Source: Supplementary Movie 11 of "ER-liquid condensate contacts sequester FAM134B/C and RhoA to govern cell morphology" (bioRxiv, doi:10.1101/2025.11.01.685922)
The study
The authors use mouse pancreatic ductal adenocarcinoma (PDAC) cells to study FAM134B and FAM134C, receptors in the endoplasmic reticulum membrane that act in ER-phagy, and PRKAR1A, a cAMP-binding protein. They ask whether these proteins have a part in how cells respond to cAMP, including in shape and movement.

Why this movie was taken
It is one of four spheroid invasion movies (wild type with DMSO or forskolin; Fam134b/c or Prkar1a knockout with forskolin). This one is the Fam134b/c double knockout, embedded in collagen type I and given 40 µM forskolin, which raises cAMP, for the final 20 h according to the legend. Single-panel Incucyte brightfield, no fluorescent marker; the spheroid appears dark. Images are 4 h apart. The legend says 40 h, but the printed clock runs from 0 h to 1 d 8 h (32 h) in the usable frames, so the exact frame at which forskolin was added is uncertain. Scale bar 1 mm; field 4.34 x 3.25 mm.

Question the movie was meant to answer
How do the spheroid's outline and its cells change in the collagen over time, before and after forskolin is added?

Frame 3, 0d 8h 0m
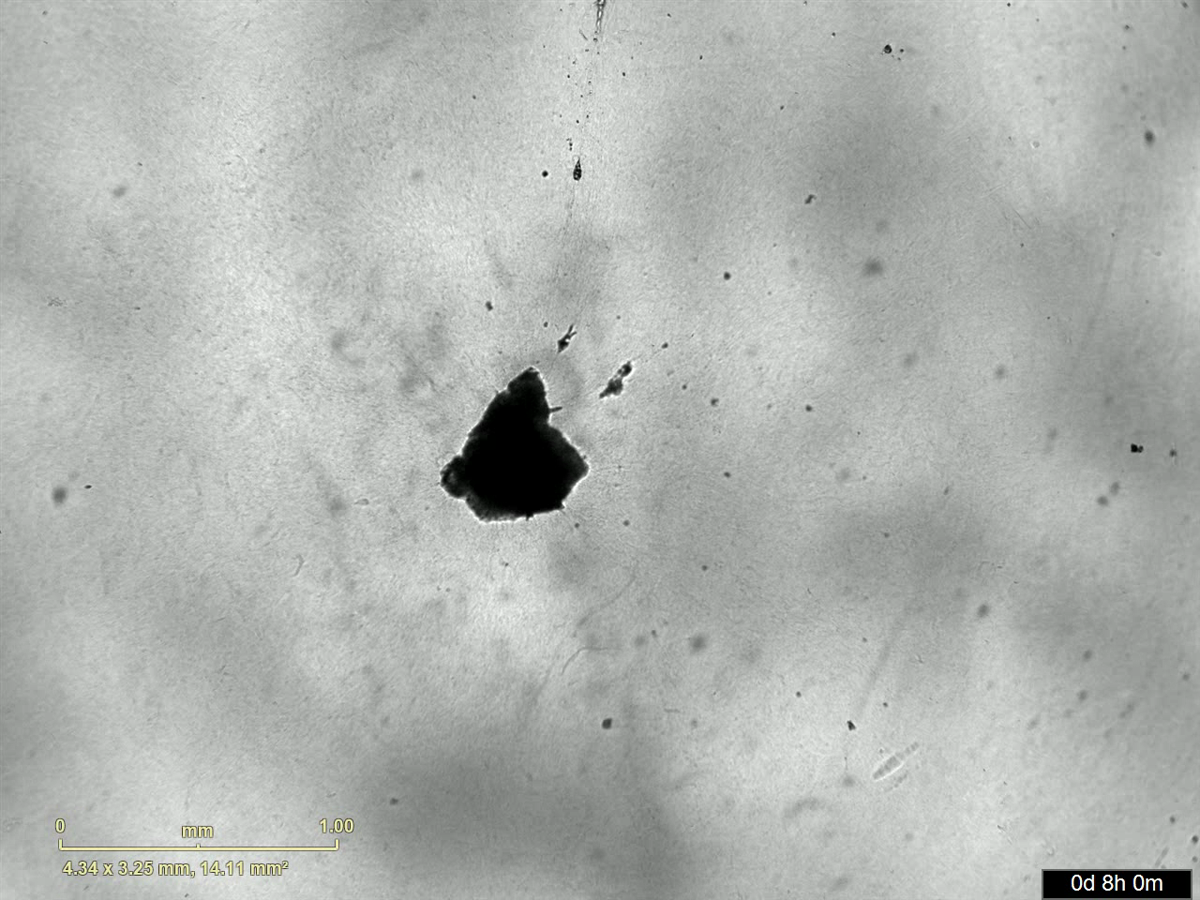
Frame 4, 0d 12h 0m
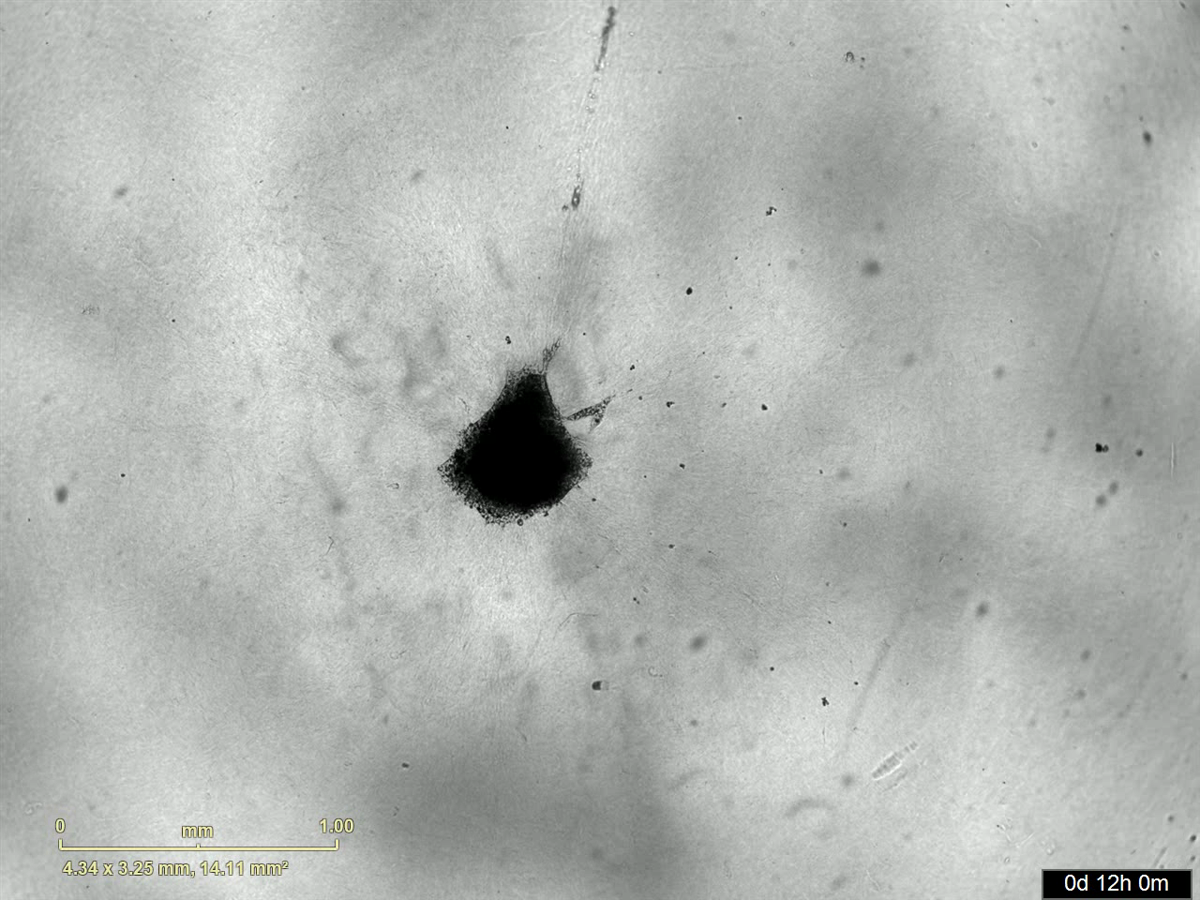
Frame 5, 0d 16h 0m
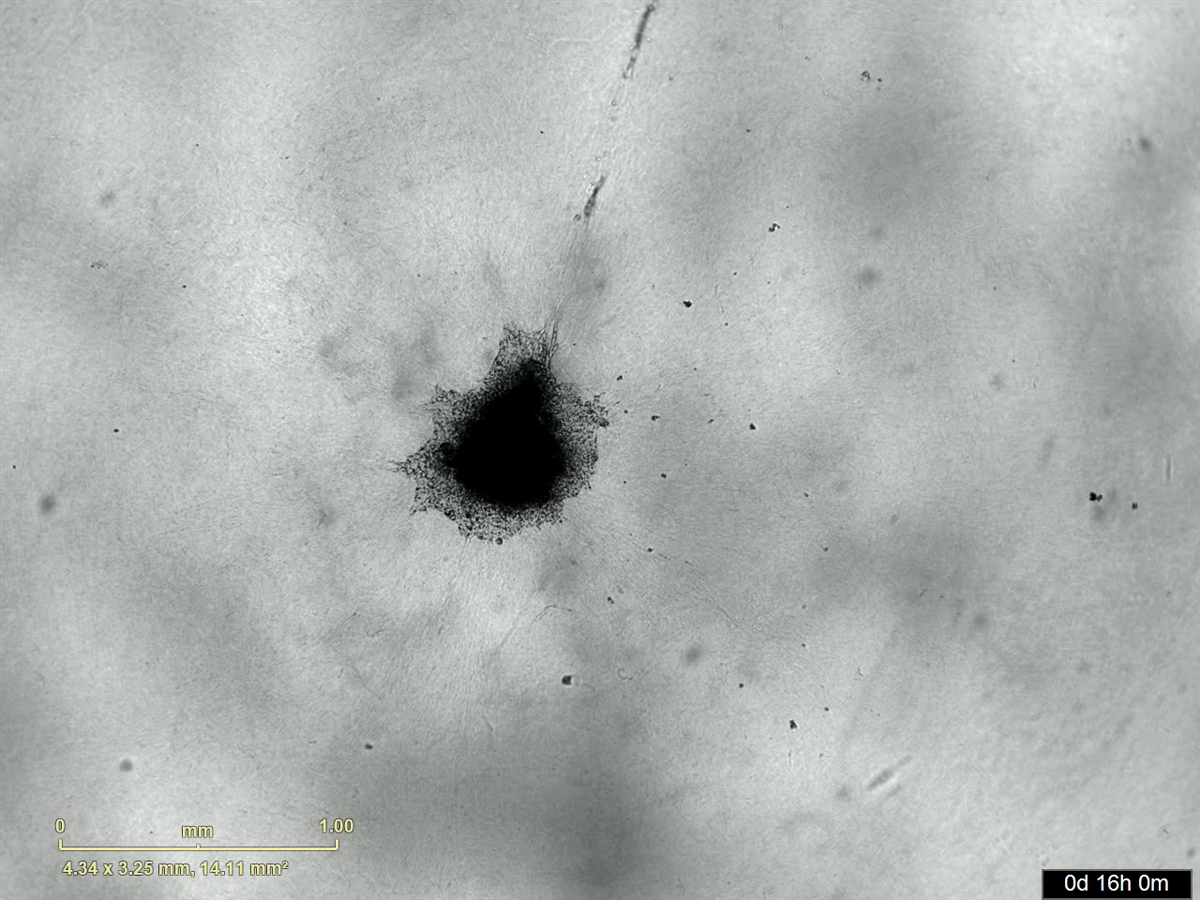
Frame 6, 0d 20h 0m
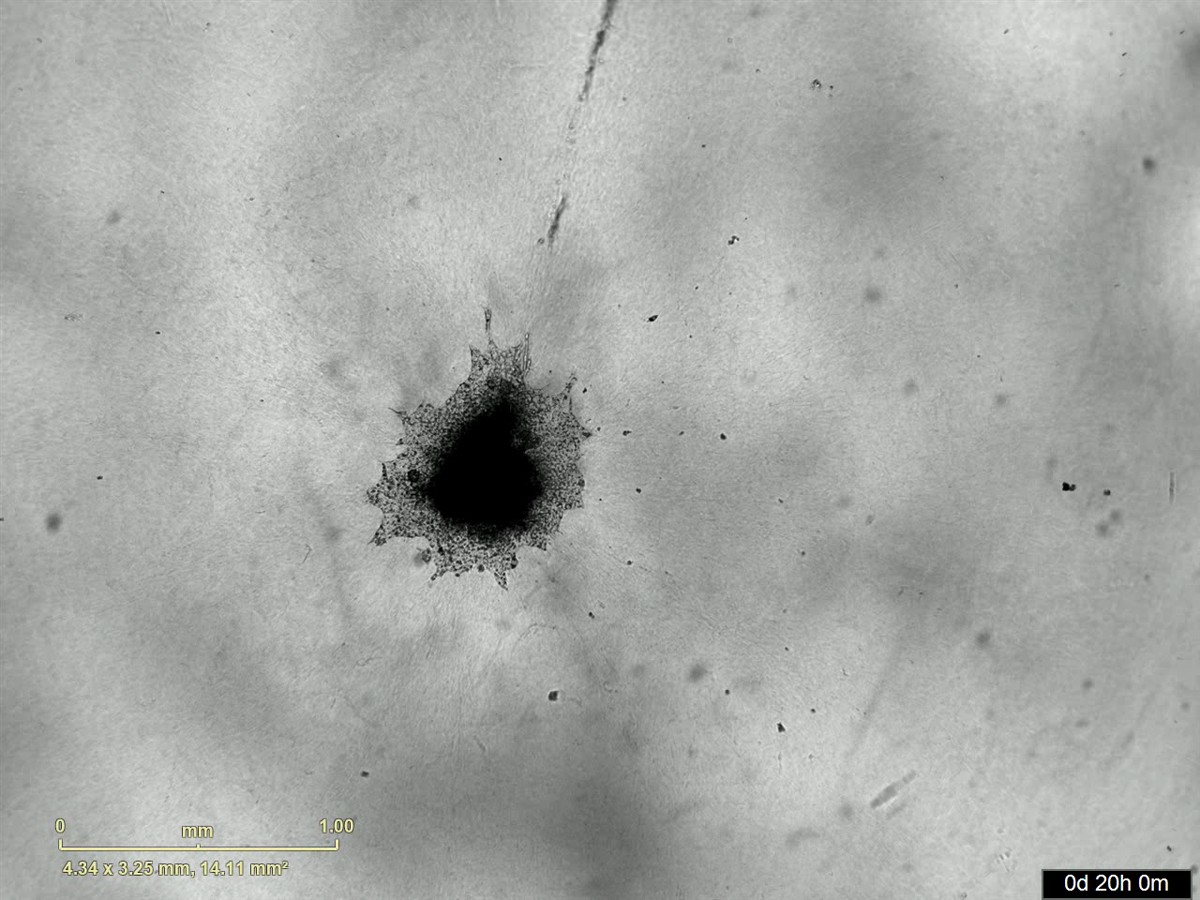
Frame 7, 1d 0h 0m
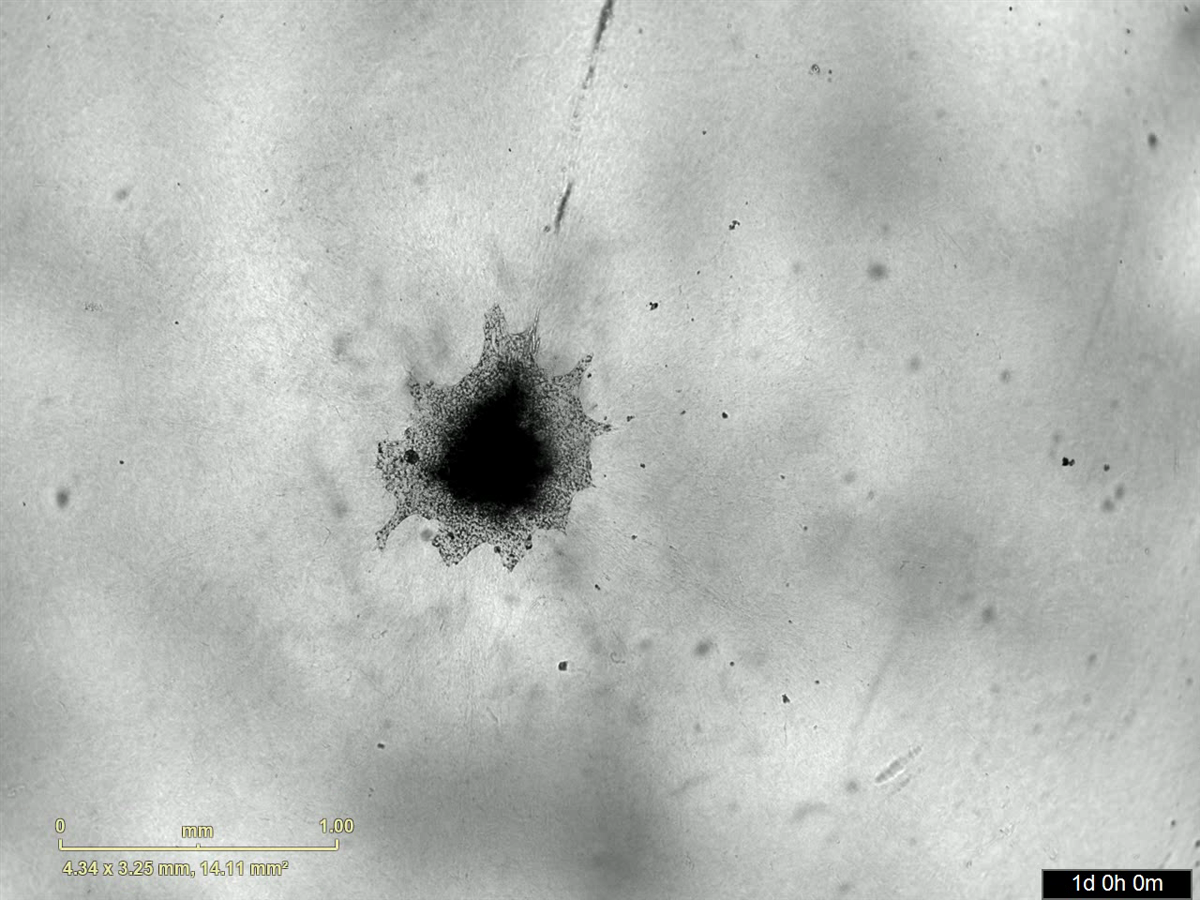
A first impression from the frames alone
The gel disturbance between 12 and 20 h may be a built-in time stamp for drug addition, and it coincides with the onset of spreading. Frames and notes: after 12 h of steady inward haul, the gel turns about 4° by 16 h and turns back by 20 h, and the continuous skirt first appears by 16 h. Established: adding drug or changing medium means handling the plate and exchanging fluid, which can shift a soft gel. Inference: forskolin may have gone in between 12 and 20 h rather than at about 20 h. If it went in before 16 h, the spreading burst my notes call drug-free would be a response, or a handling effect. The earlier observation that wild-type spheroids given forskolin already disperse by 16 h would also fit. The twist alone cannot tell drug addition from other handling.

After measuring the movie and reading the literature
Plate was disturbed before the stated drug time
A shared plate shift, clear in three of four spheroid movies, begins between 12 and 16 hours, before the stated 20-hour drug addition, and two of three forskolin spheroids spread abruptly in that same interval, but whether the drug, the handling or chance caused the spreading cannot be told from these movies.

The tests that would settle this, an event log and a DMSO double knockout from the same plate, cannot be run here. What follows rests on four wells, one of them DMSO.

The reader saw the collagen turn between 12 and 16 h, turn back by 20 h, and a skirt of cells appear meanwhile, and asked whether this dates forskolin addition. The turn is real. Gel patches in the double-knockout movie match best unrotated from 8 to 12 h, at 5-6 degrees from 12 to 16 h, and at 3-4 degrees the other way from 16 to 20 h; a synthetic turn is recovered correctly. It is a little larger than stated and about two thirds undone by 20 h.

It has the marks of handling. In 3 of 4 wells, DMSO included, plate-bound debris jumps together by about 11 pixels, then 18, then 26 back; in the fourth, gel motion hides it. Shading is stable before 12 h and after 24 h and changes between. A plate moved or reseated more than once is the simple account, though inferred.

It does not date the drug. Three intervals are disturbed. Reach of cells beyond the core jumps from 12 to 16 h in 2 of 3 forskolin wells: wild type 72 to 174 µm, double knockout 58 to 130. But the Prkar1a knockout with forskolin gains exactly what DMSO does, 58 to 72 µm. My earlier measure showed DMSO flat; that was debris. The two wells that jump are also the two whose gels clearly turned and turned back, while the DMSO gel did not turn, so slip, drug and chance are confounded. All four wells have a fringe at 12 h. In favour of early drug, wild-type forskolin cells are already single at 16 h, as the paper reports for forskolin.

The paper leaves room. Fig. 7 says 48 h, final 24 h; the movie legends say 40 h, final 20 h; Methods say the day after collagen. The file runs to 40 h, so the legend implies 20 h, while a clip of the last 40 of 48 h would imply about 16 h. The figures read show endpoints only, and those do not depend on this timing. Compaction before spreading without a cAMP drug is known in another cell line.

I put addition before the 16 h scan at 35%, 16-20 h at 20%, and at or after 20 h at 45%. What remains is a caution: the shared jump is an artefact, and frames from 16 h on should not be called a drug-free baseline without the log.

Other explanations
1. Drug added at or after 20 h as printed, earlier shifts being other handling (45%). For: legend, the 20-24 h shift in 3 of 4 wells, brightness rebound. Against: WT forskolin cells scattered singly by 16 h (1 of 1 such movie).
2. Added at 16-20 h (20%). For: plate shift then. Against: the S10 and S11 jumps precede it.
3. Spreading is the normal end of compaction, with wells differing in size, shape and start. For: fringe in 4 of 4 wells at 12 h; compaction precedes protrusion elsewhere; S12 and DMSO advance equally. Against: S10 and S11 jump together. Compatible with rival 1.
4. Gel slip or slackening promoted spreading. For: the 2 wells with a clear reversing gel turn at 12-20 h are the 2 with the reach jump, and the DMSO gel did not turn. Against: only an association in 4 wells. Not excluded.
5. Focus change reveals existing cells. Fine background contrast rises at 16 h in 4 of 4 wells. It may add to texture gains, as in S12, but hardly explains about 100 um of new reach in S10.
6. Cell traction twisted the gel. Disfavoured: the plate moved in the same intervals and the turn reverses across the field.

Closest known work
PMC13768457 (passages opened), nearest: peripheral aggregates of MDA-MB-231 spheroids compact before protrusions appear (9 of 9), and matrix landmarks are tracked moving inward. Same: compaction then spreading without a cAMP drug, landmark tracking. Differs: no shared plate jump, no forskolin.
PMC11069407 (passages opened): glioblastoma spheroids draw collagen in before cells migrate out. Same: inward haul first. Differs: no twist or handling event.
PMC3898478 (passages opened): forskolin plus IBMX reversibly stops ruffling and depletes focal-adhesion paxillin in PDAC cells. Differs: 2D, migration inhibited.
PMC11665421 (abstract only): invasion onset varies with matrix porosity and vimentin.
PMC11972447 (abstract only): meniscus limits imaging in wells; relevant to shading only.
Left as new: only the dating caution for these four movies. Plate shifts after handling are ordinary experience (established knowledge).

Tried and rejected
1. 'Burst in 3 of 3 forskolin wells, DMSO flat' (ring texture): rejected. Debris beside the DMSO spheroid inflated its 12 h value; by sector median DMSO rises 1.26-fold, and S12 gains no more reach than DMSO.
2. Unrotated-patch registration missed the gel turn; replaced by rotation voting with a synthetic control.
3. First skirt segmentation hugged the core or overflowed; discarded. The area values of a check contain a halo and are not used.
4. Gel recoil as a sign of drug relaxation: field scale rises 1-2% in forskolin wells and 0.4% in DMSO at 12->16 h, but the plate-bound layer in S11 scales equally (1.012), so focus or magnification explains it.
5. A lasting shading step from added volume: the change is spread over 12-24 h.
6. A check gave no output; rerun as a check.

